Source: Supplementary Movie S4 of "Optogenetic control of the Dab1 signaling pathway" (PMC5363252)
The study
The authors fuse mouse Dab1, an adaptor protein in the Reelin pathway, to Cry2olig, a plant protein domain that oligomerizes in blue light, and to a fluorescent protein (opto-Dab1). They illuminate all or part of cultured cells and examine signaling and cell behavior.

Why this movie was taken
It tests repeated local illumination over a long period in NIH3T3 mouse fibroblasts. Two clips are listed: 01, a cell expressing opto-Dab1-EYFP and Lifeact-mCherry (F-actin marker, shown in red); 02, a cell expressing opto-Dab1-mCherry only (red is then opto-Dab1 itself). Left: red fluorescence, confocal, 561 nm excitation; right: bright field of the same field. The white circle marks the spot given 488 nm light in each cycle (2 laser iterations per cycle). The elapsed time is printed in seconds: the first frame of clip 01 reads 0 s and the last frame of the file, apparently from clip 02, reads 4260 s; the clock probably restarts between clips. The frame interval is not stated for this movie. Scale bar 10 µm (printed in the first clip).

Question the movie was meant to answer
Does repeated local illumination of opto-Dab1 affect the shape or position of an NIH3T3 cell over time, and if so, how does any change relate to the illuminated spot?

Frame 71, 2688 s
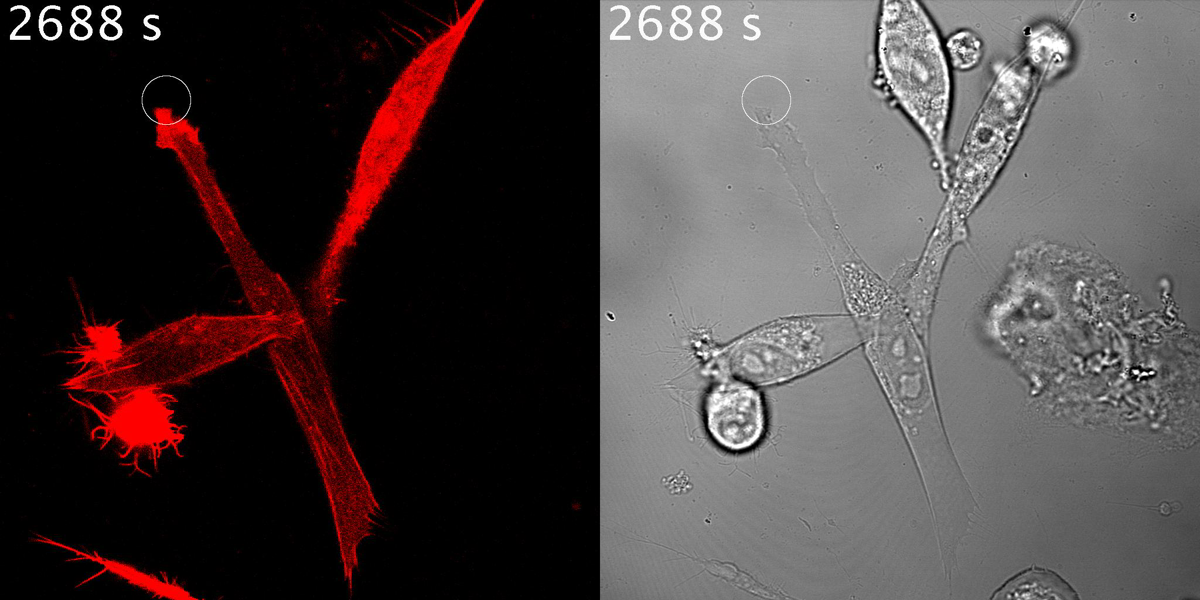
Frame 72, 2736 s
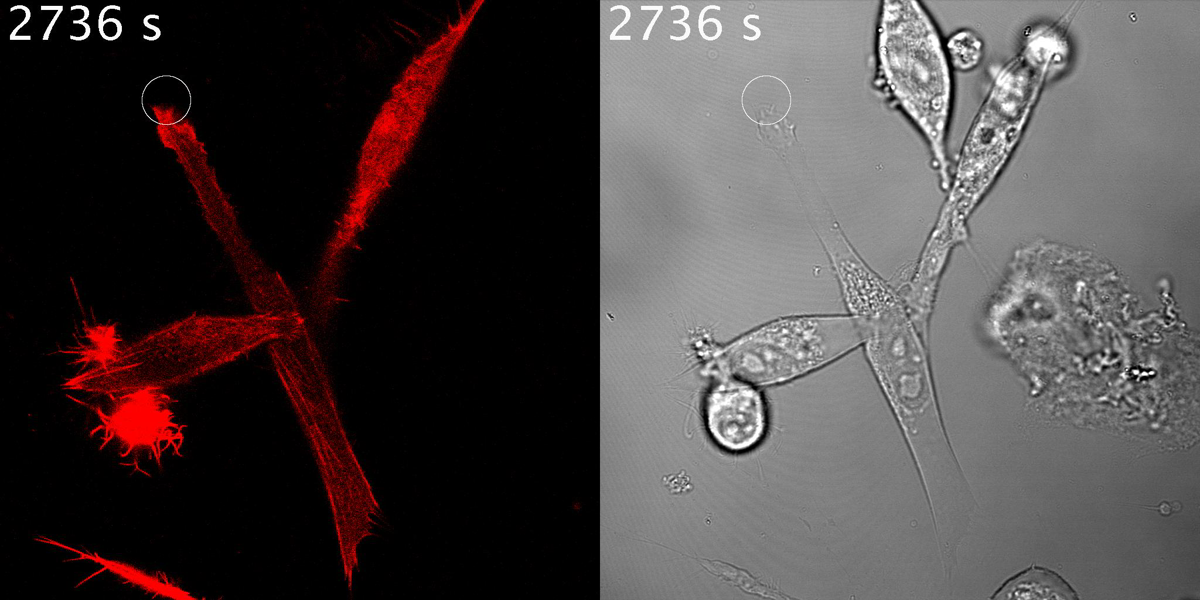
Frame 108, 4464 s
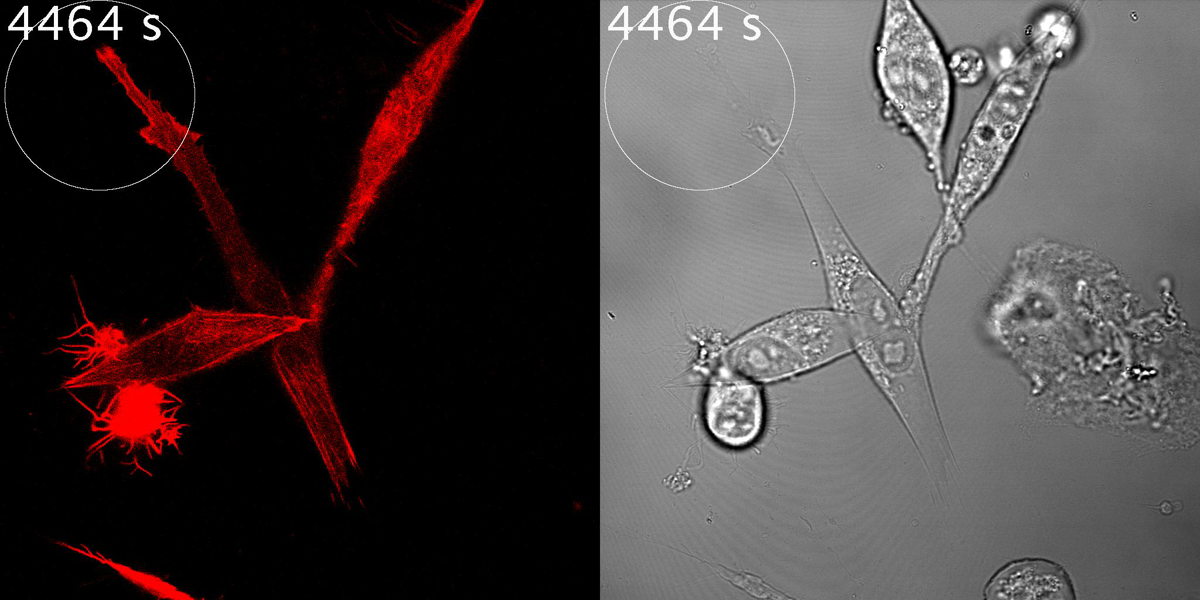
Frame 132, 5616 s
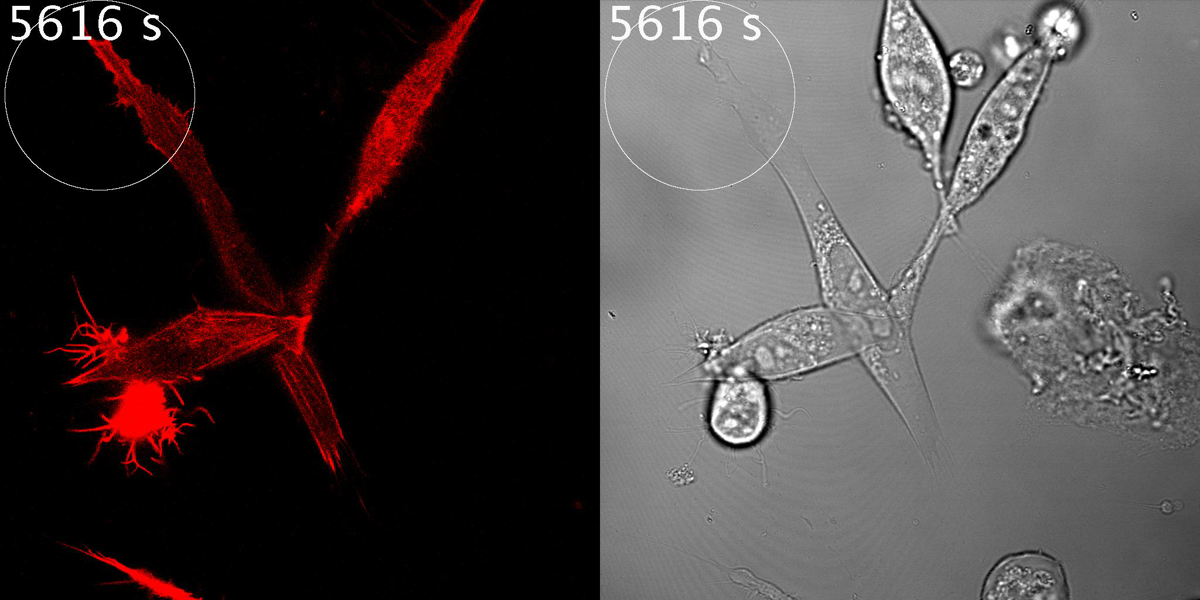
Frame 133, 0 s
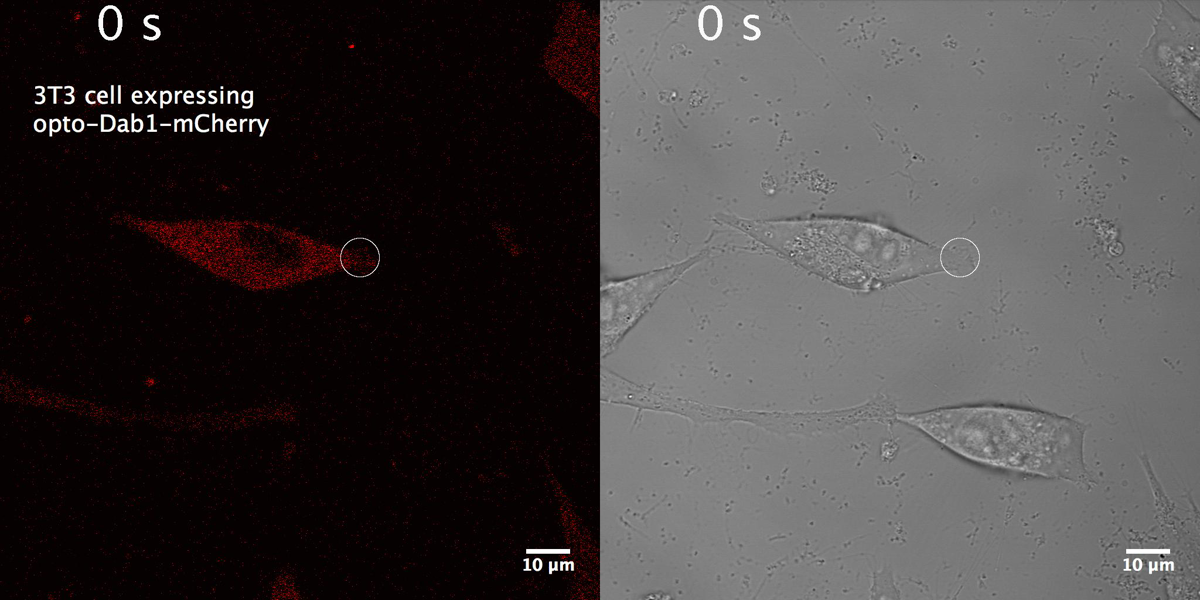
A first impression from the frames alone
The actin-rich shoulder starts on arm membrane that the light spot had just left. Notes 4 and the summary say the shoulder begins outside the current spot. Comparing circle positions adds something: at 3264 s the enlarged circle covers the part of the arm where the shoulder later sits, and at 3648 s the shifted circle no longer does. The circle shifted at 3504 s and the shoulder was seen by 3552 s, then moved toward the lit zone. So the shoulder formed in recently lit, newly dark membrane, close to the new light border. Two inferences are possible. One is a rebound when local Dab1 clusters disperse, for example release of a Rac/Arp2/3 pool from inhibition or from Dab1 depletion by degradation. The other is residual signaling on wide, previously lit membrane that merges toward the lit side. Either would mean the light history, not just the present spot, shapes the actin. The coincidence occurs only once and may be chance.

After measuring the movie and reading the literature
Arm ruffling began before the light moved away
In one fibroblast, an actin ruffle on the middle of the cell arm peaked after the light spot had shifted away, but it had begun about two and a half minutes earlier while still lit, so leaving the light did not start it; whether the earlier light caused it or it arose on its own cannot be decided from one cell.

The tests that would settle the cause are missing: no unlit Lifeact arm, no 5F mutant with Lifeact, no opto-Dab1 image in clip 01. What follows is one cell and one circle shift.

The first reader saw an actin-rich shoulder form where the light circle had just been, and suggested that light history, perhaps a rebound on darkness, triggered it. The geometry is right. At frame 88 (3504 s) the wide circle stepped up-left; the ruffling stretch lies inside the old circle and outside the new one, and drift is sub-pixel.

The timing is not. Both arm edges just inside the old border brightened at frames 85-87, under the light (z 4.0-9.9 against frames 77-83; visible). This is the refutation the reader specified for a trigger by darkness. The account also merges two events: ruffles peaking at frame 90, 8-17 µm outside the new border, which fade; and a second burst from frame 95, 0-7 µm outside, which becomes the shoulder and moves tipward at about 0.85 µm/min.

A slow, lingering response to direct light is marginally the best explanation. Opto-Dab1 leaves the membrane with a half-time near 10 min; lit neurite shafts protrude within 200-400 s; the rise came 384 s after the wide circle was switched on; 2 of 2 wide-circle episodes were followed by shaft ruffles inside the former circle. Recently lit edge made up 17.6% of the eligible dark edge but 54% of burst area. In one neuron of Movie S7 the lit lamella stays extended about 4 min in the dark, then shrinks without a surge.

Much speaks against a firm claim. Three of ten bursts occurred on membrane essentially never lit. Recently lit membrane is also nearer the active tip. The first wide episode raised only one edge, and in the second only 30 px of the long lit shaft rose while other parts were flat or fell. A neighbour's tip outside the spot flares repeatedly. Spontaneous ruffling is therefore almost as likely; tipward actin waves are known in neurons and self-propelled actin assemblies elsewhere. Light-history effects have been tested properly with opto-PI3K in neutrophil-like cells.

The source paper gives Movie S4 one Results sentence and no figure, but Figs 1f, 3a and 6 supply the kinetics, spread and shaft protrusion that make the event ordinary. What is left as new is a single-cell timing detail. Interest is low.

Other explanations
1. Spontaneous arm ruffling / actin front, coincident with the light step (~44%). For: 3 of 10 bursts on never-lit membrane, one 8-14 µm outside the spot; a neighbour's tip outside the spot flares repeatedly (bright area 341 px at frame 19, 0 at 47, 329 at 59, 20 at 69, 828 at 123), though it touches the lit cell and its opto-Dab1 level is unknown. Tipward actin waves are known in neurons at 2-3 µm/min, faster than 0.85 here. Against: onset on both edges just inside the lit border; 2 of 2 wide episodes followed by a ruffle; enrichment on recently lit edge (confounded).
2. Rebound on darkness (~3%). For: the peak falls after the shift; the second burst starts entirely in the dark. Against: precursor under light; slow off-rate; no former-spot surge in S7. The S7 increase after darkness is at the opposite end (17.0k at frame 151 to 20-27k later), which Fig. 6f already shows.
3. Spread of PIP3/Akt from the new spot (~4%). For: Akt-PH spreads ~10 µm (Fig. 3a); the second burst is 0-7 µm outside. Against: the first burst precedes the new spot and is 8-17 µm outside it.
4. Drift, focus or display artefact (~1%): sub-pixel drift, normalised intensity, and real shape change.

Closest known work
Nearest: PMC5363252 (opened; source): same construct, slow off-rate, light-induced shaft protrusion in neurons. Left over here: a shaft ruffle in one fibroblast whose start under light and peak after light are not described there.
PMC5741660 (opened, passages): actin waves flaring neurite shafts and moving to the tip at 2-3 µm/min; neurons, no optogenetics, faster.
PMC10553818 (opened, passages): opto-PI3K in HL-60 cells, a controlled test of prestimulated versus naive edges and Rac negative feedback; the nearest light-history study, in another cell type.
PMC13400641 (opened, passages): self-propelled treadmilling actin assemblies drive unprompted protrusion.
PMC8042924 (opened, passages): PA-Rac1 ruffles need continuous activation; a different tool, and a contrast.
PMC5372798 (listing only): wave interval scales with neurite width.

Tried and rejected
Dark rebound: contradicted by the precursor and not seen in S7. One continuous wave from frame 88 to 126: the first burst fades and a second rises further out. S2 as a dark-phase test: dropped, focus jumps at ~445 and ~595 s dominate the area trace. Burst enrichment on recently lit membrane (54% vs 17.6%): found, but not used as proof because recently lit membrane lies near the tip and samples are correlated; no p value given. Opto-Dab1 depletion: untestable, EYFP not shown. Circle fits for frames 1-14 were spoiled by the caption and not used.

